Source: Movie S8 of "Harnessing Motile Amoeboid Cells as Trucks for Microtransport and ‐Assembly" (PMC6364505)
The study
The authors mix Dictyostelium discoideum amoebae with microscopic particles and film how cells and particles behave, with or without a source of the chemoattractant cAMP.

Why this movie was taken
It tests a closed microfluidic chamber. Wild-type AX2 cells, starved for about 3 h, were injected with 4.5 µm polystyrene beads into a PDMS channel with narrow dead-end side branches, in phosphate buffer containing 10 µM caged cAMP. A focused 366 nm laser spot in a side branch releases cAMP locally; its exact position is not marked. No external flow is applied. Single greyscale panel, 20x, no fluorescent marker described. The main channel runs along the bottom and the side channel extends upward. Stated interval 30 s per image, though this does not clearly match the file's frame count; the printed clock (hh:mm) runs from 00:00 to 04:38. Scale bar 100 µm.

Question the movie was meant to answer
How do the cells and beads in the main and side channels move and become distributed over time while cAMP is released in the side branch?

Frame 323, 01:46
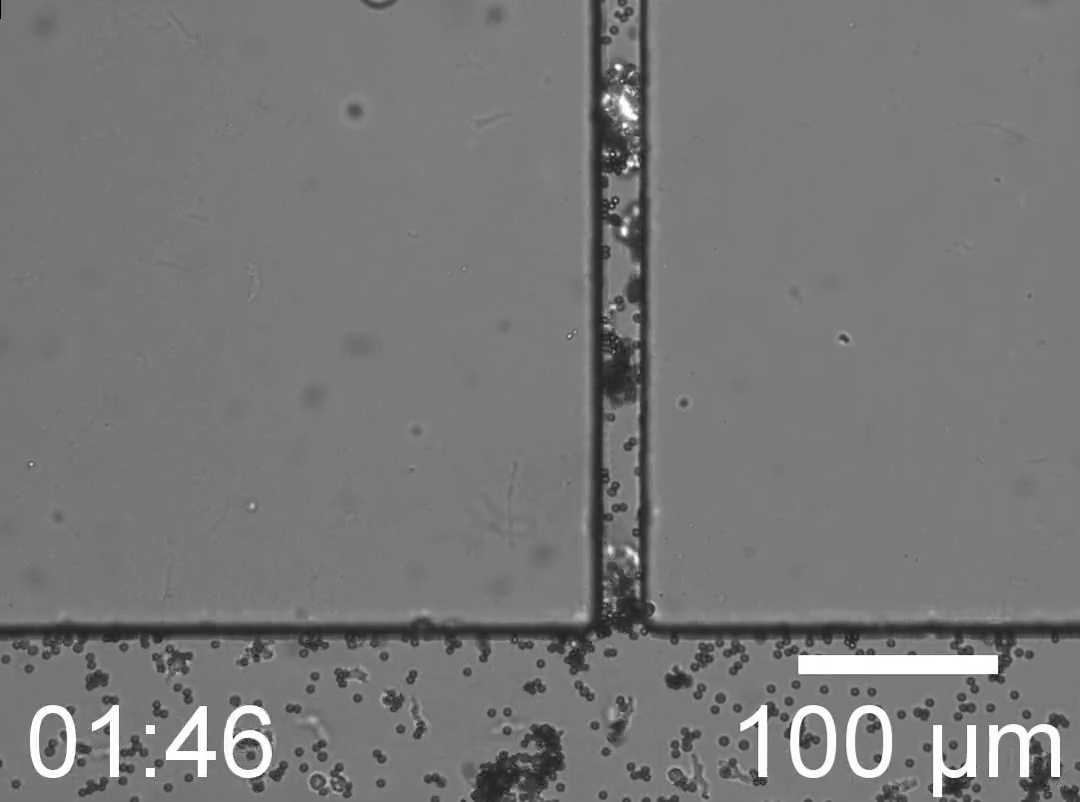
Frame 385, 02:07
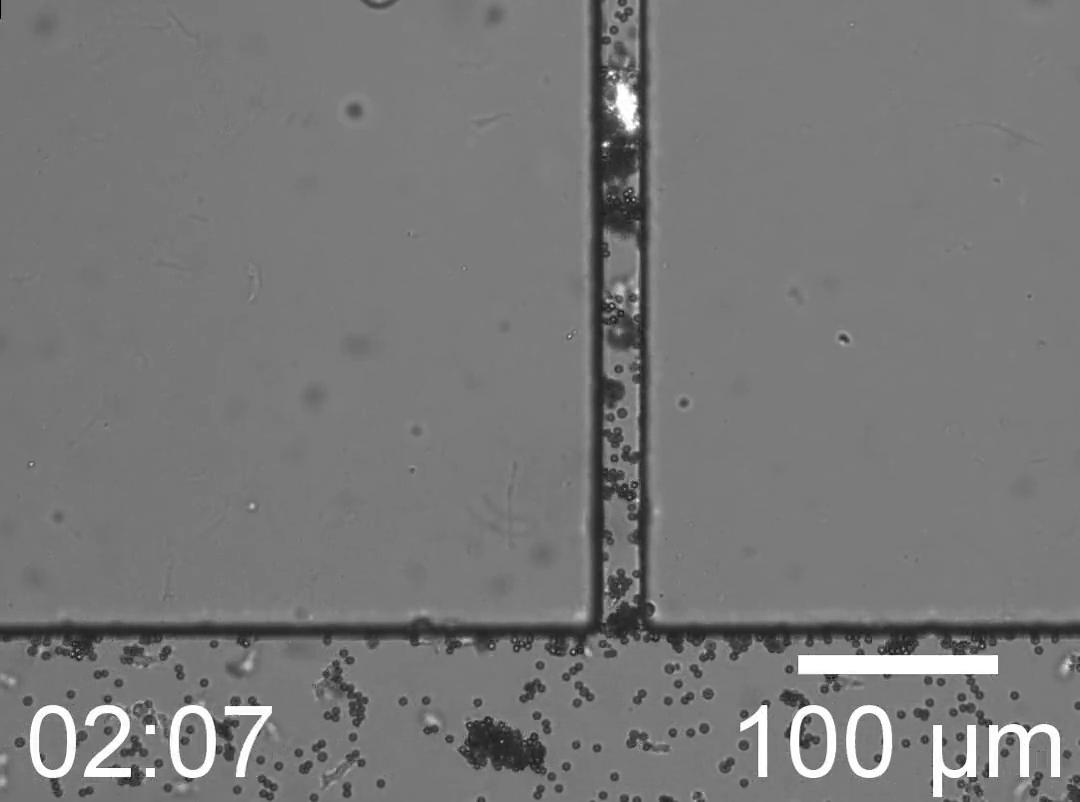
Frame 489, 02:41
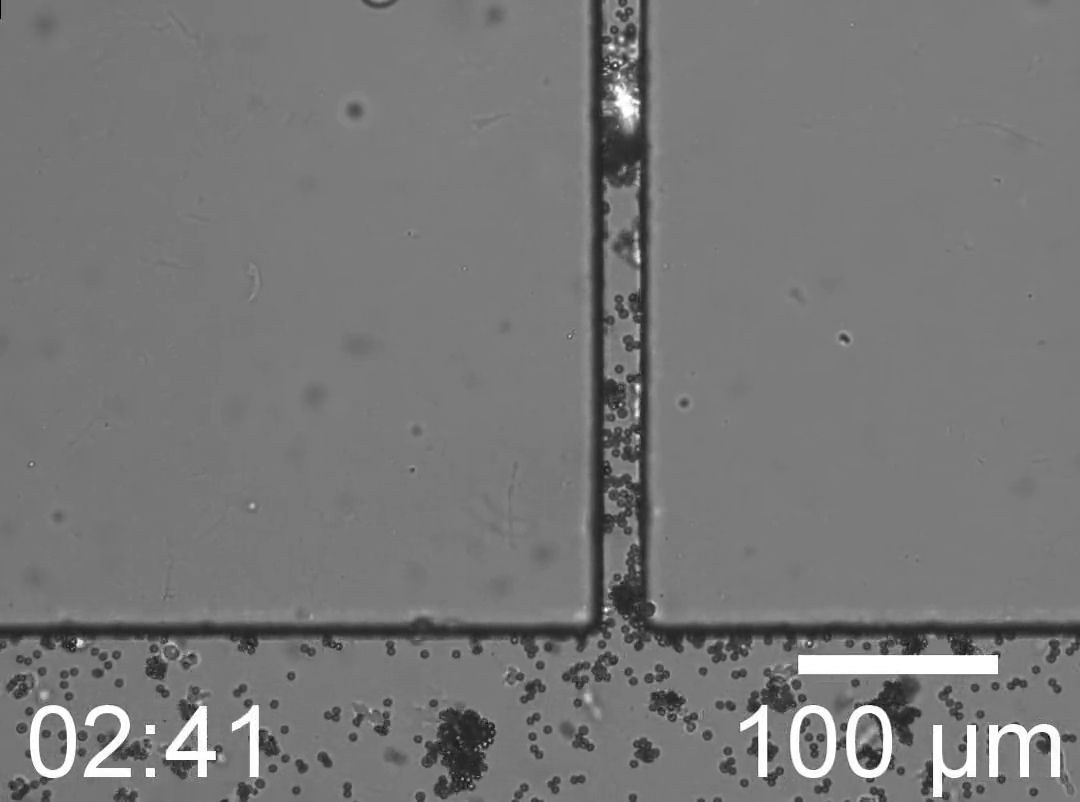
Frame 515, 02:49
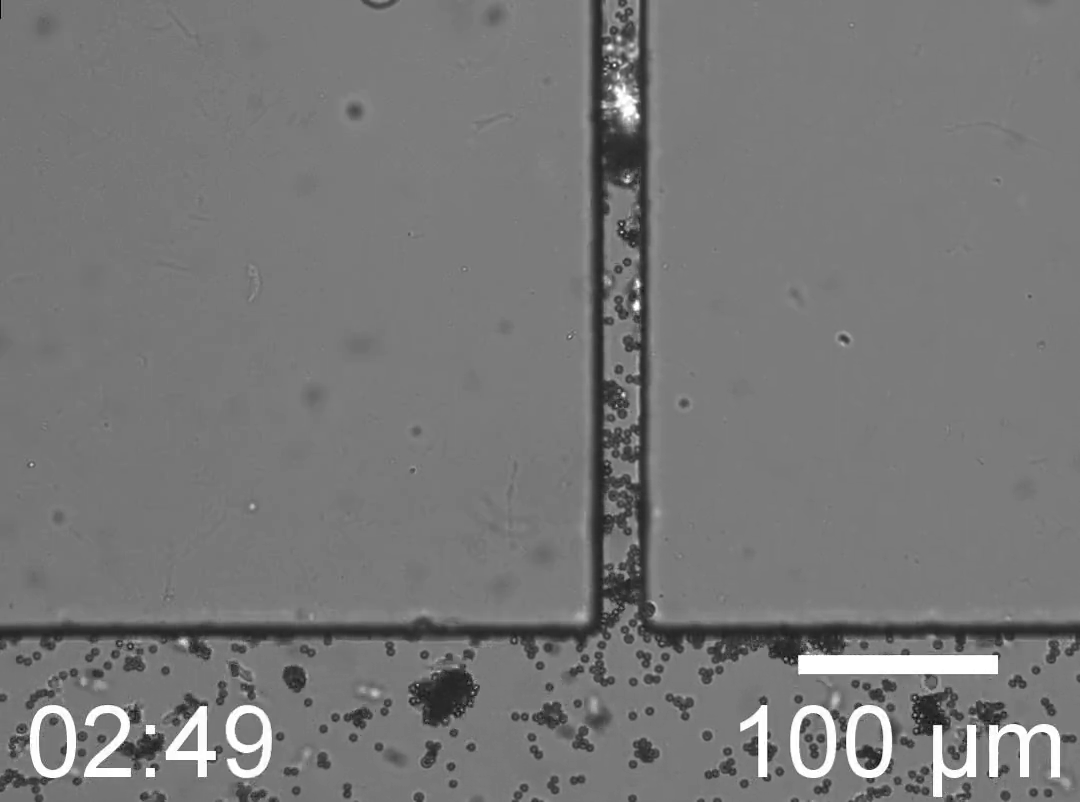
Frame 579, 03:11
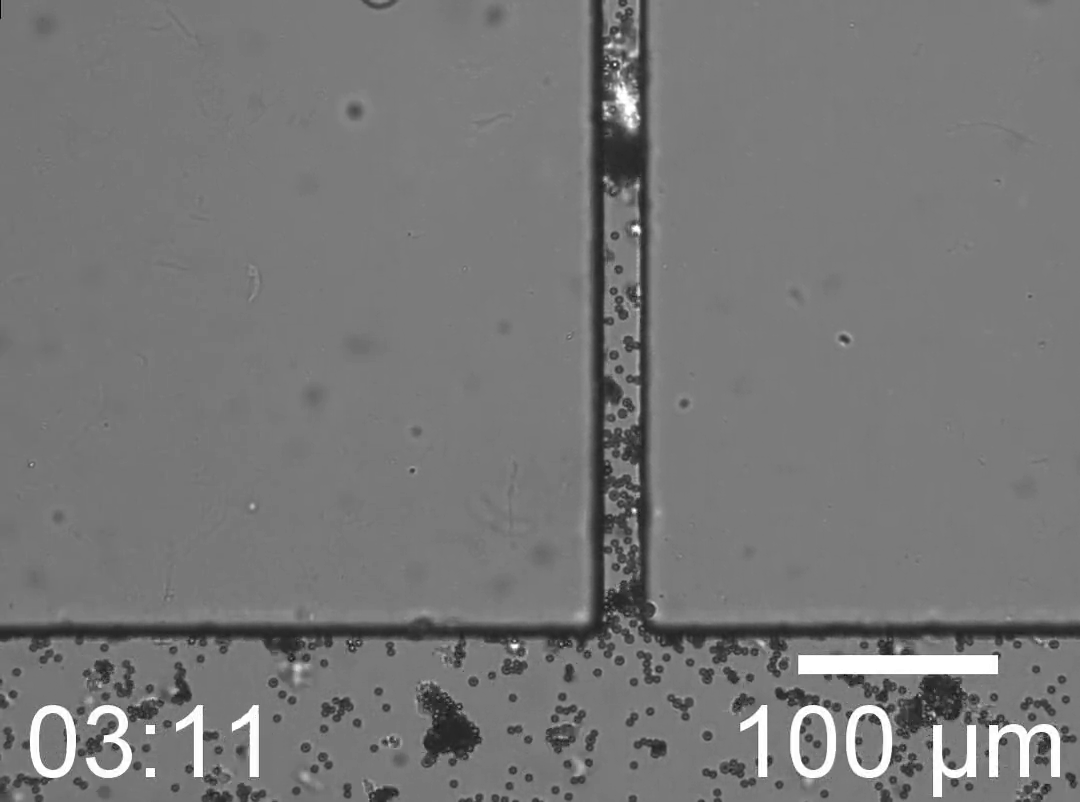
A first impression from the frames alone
Cells and cargo demix at the destination, leaving a one-sided bead plug behind a cell-rich aggregate. In the frames, mixed cell-bead convoys arrive and end as two adjoining zones: a bright, cell-rich zone near 260 µm and a dense dark bead plug on its mouthward side only. Later loads add to the plug (by 02:41) and the arrangement lasts to 04:38. No matching plug forms on the far side, although some cells also arrived from there. It is known that aggregating Dictyostelium cells adhere to one another. I infer that front-pulling, rear-held cargo plus stronger cell-cell than cell-bead adhesion sorts the mixture, so the side on which cargo lies records the direction of arrival. The mixture then ends as a sorted structure rather than a simple accumulation.

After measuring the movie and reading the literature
Amoebae lead, bead cargo trails and jams
In one filmed channel, 3 of 6 bead masses moving towards the attractant had visibly more cell material in front than behind, and the first of them, already in that order at the entrance, became a lasting bead plug mostly on the side it came from.

The first reader saw a bright cell-rich zone about 260 µm inside the side branch with a bead plug on its mouthward side, and proposed that cells and cargo demix there. What the claim needs most could not be run: separate labels, z-stacks, a two-sided source and an adhesion change. The tests that could be run support the plug, move the sorting earlier, and limit how general it is.

The plug is real, once, in one branch. A dense block travels up the branch, stops at about frame 301 and stays 246-249 µm inside to the end, apart from a thicker phase as later loads join. Bead outlines resolve as it arrives. Mouthward dark fraction rises from 0.02 to 0.85. The far side ends at 0.12 and has a small bead group of its own, so the arrangement is strongly, not strictly, one-sided.

The bright zone is a poor guide to cells. A streak sits there in frame 1 and saturation changes as material enters the beam; most simply it is scattered laser light. Beads are visible inside it.

The load that made the plug was ordered before arrival: cells lead and beads trail at the mouth, about 35 min earlier, and along the branch away from the spot. I then counted all six dark-mass movements I could track. Three had clearly more cell-bright material ahead than behind (7/7, 7/7 and 5/6 frames); one was mixed and two had almost no visible cell front. The first two came from one mass. So the order is not a rule for every load.

The best explanation, at about 0.6, is that some groups arrive with cells in front and cargo behind, and the narrow dead end keeps that order. Pulling, attachment and blockage are inferred. Adhesion-driven sorting may act earlier: the paper's Fig. 1F seems to show beads around a paler aggregate centre, but my intensity test in Movie S4 went the other way. Direction of arrival cannot be separated from supply.

The plug was seen again in 0 of 5 other movies; S7, the one comparable movie, hides its source and shows mixed order.

The paper prints the plug in Fig. 2E and a cell ahead of its particle in Fig. 2A, but describes only transport. What is left as new is the order within three loads and its early origin: a small extension of known cargo dragging.

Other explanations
1. Cell-bead sorting by adhesion, about 0.2, but before entry rather than at the destination. For: source Fig. 1F, by eye, shows an aggregate with a dark bead rim around a paler centre, and the main-channel masses have beads massed with cells radiating out. Against: the S4 intensity test was mostly the other way, inner darker than rim. Sorting first made at the destination is about 0.05: the order was there at frame 193, about 35 min before arrival at frame 301.
2. Supply only, about 0.15: most loads came from the mouth. For: three movements had no cell front and a small far supply matches a small far cap. Against: it does not explain cells preceding beads in L1-L3. The claim that the plug records direction of arrival cannot be separated from supply.
3. Optical artefact for the whole effect, about 0.05. It explains much of the brightness, not the order seen far from the spot.
4. Light damage at the spot helping to arrest cells: not excluded, no laser-off control.

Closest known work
Nearest: PMC6364505 (source, opened). Same movie, cargo transport, single cell leading its particle, plug printed in Fig. 2E. Left as new: the cell-front/bead-rear order within three loads, its presence before arrival, and late cells stopped behind the plug. 
PMC12849310 (opened, passages): beads on detached Dictyostelium show no net movement, and it cites beads on migrating adherent cells staying fixed relative to the substratum; 0.5 µm beads, single cells, no plug. 
PMC4193783 (opened, passages): a model of sorting by chemotaxis plus differential adhesion between cell types, not inert beads. 
PMC7849737, PMC5051935 (search entries only): Dictyostelium in narrow channels. 
Nine searches found no bead plug behind a chemotactic aggregate; they cover openly licensed titles and abstracts only.

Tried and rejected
Sorting first made at the destination: rejected, order precedes arrival. Pure laser artefact: rejected for the order, accepted for much of the brightness. A general cells-first rule: rejected, 3 of 6 movements. Main-channel direction of bright pixels around the largest bead mass: 0.72-0.93 vs area nulls 0.61-0.72 at frames 141-159, but against it 0.65 vs 0.80 at frame 121, 0.46 vs 0.53 at 25, and 0.10 vs 0.74 at 173; the tracked mass changes identity and is a mass left behind after 165, so unreliable. S4 bead-poor core: not found. First S7 profile used the wrong axis, replaced.

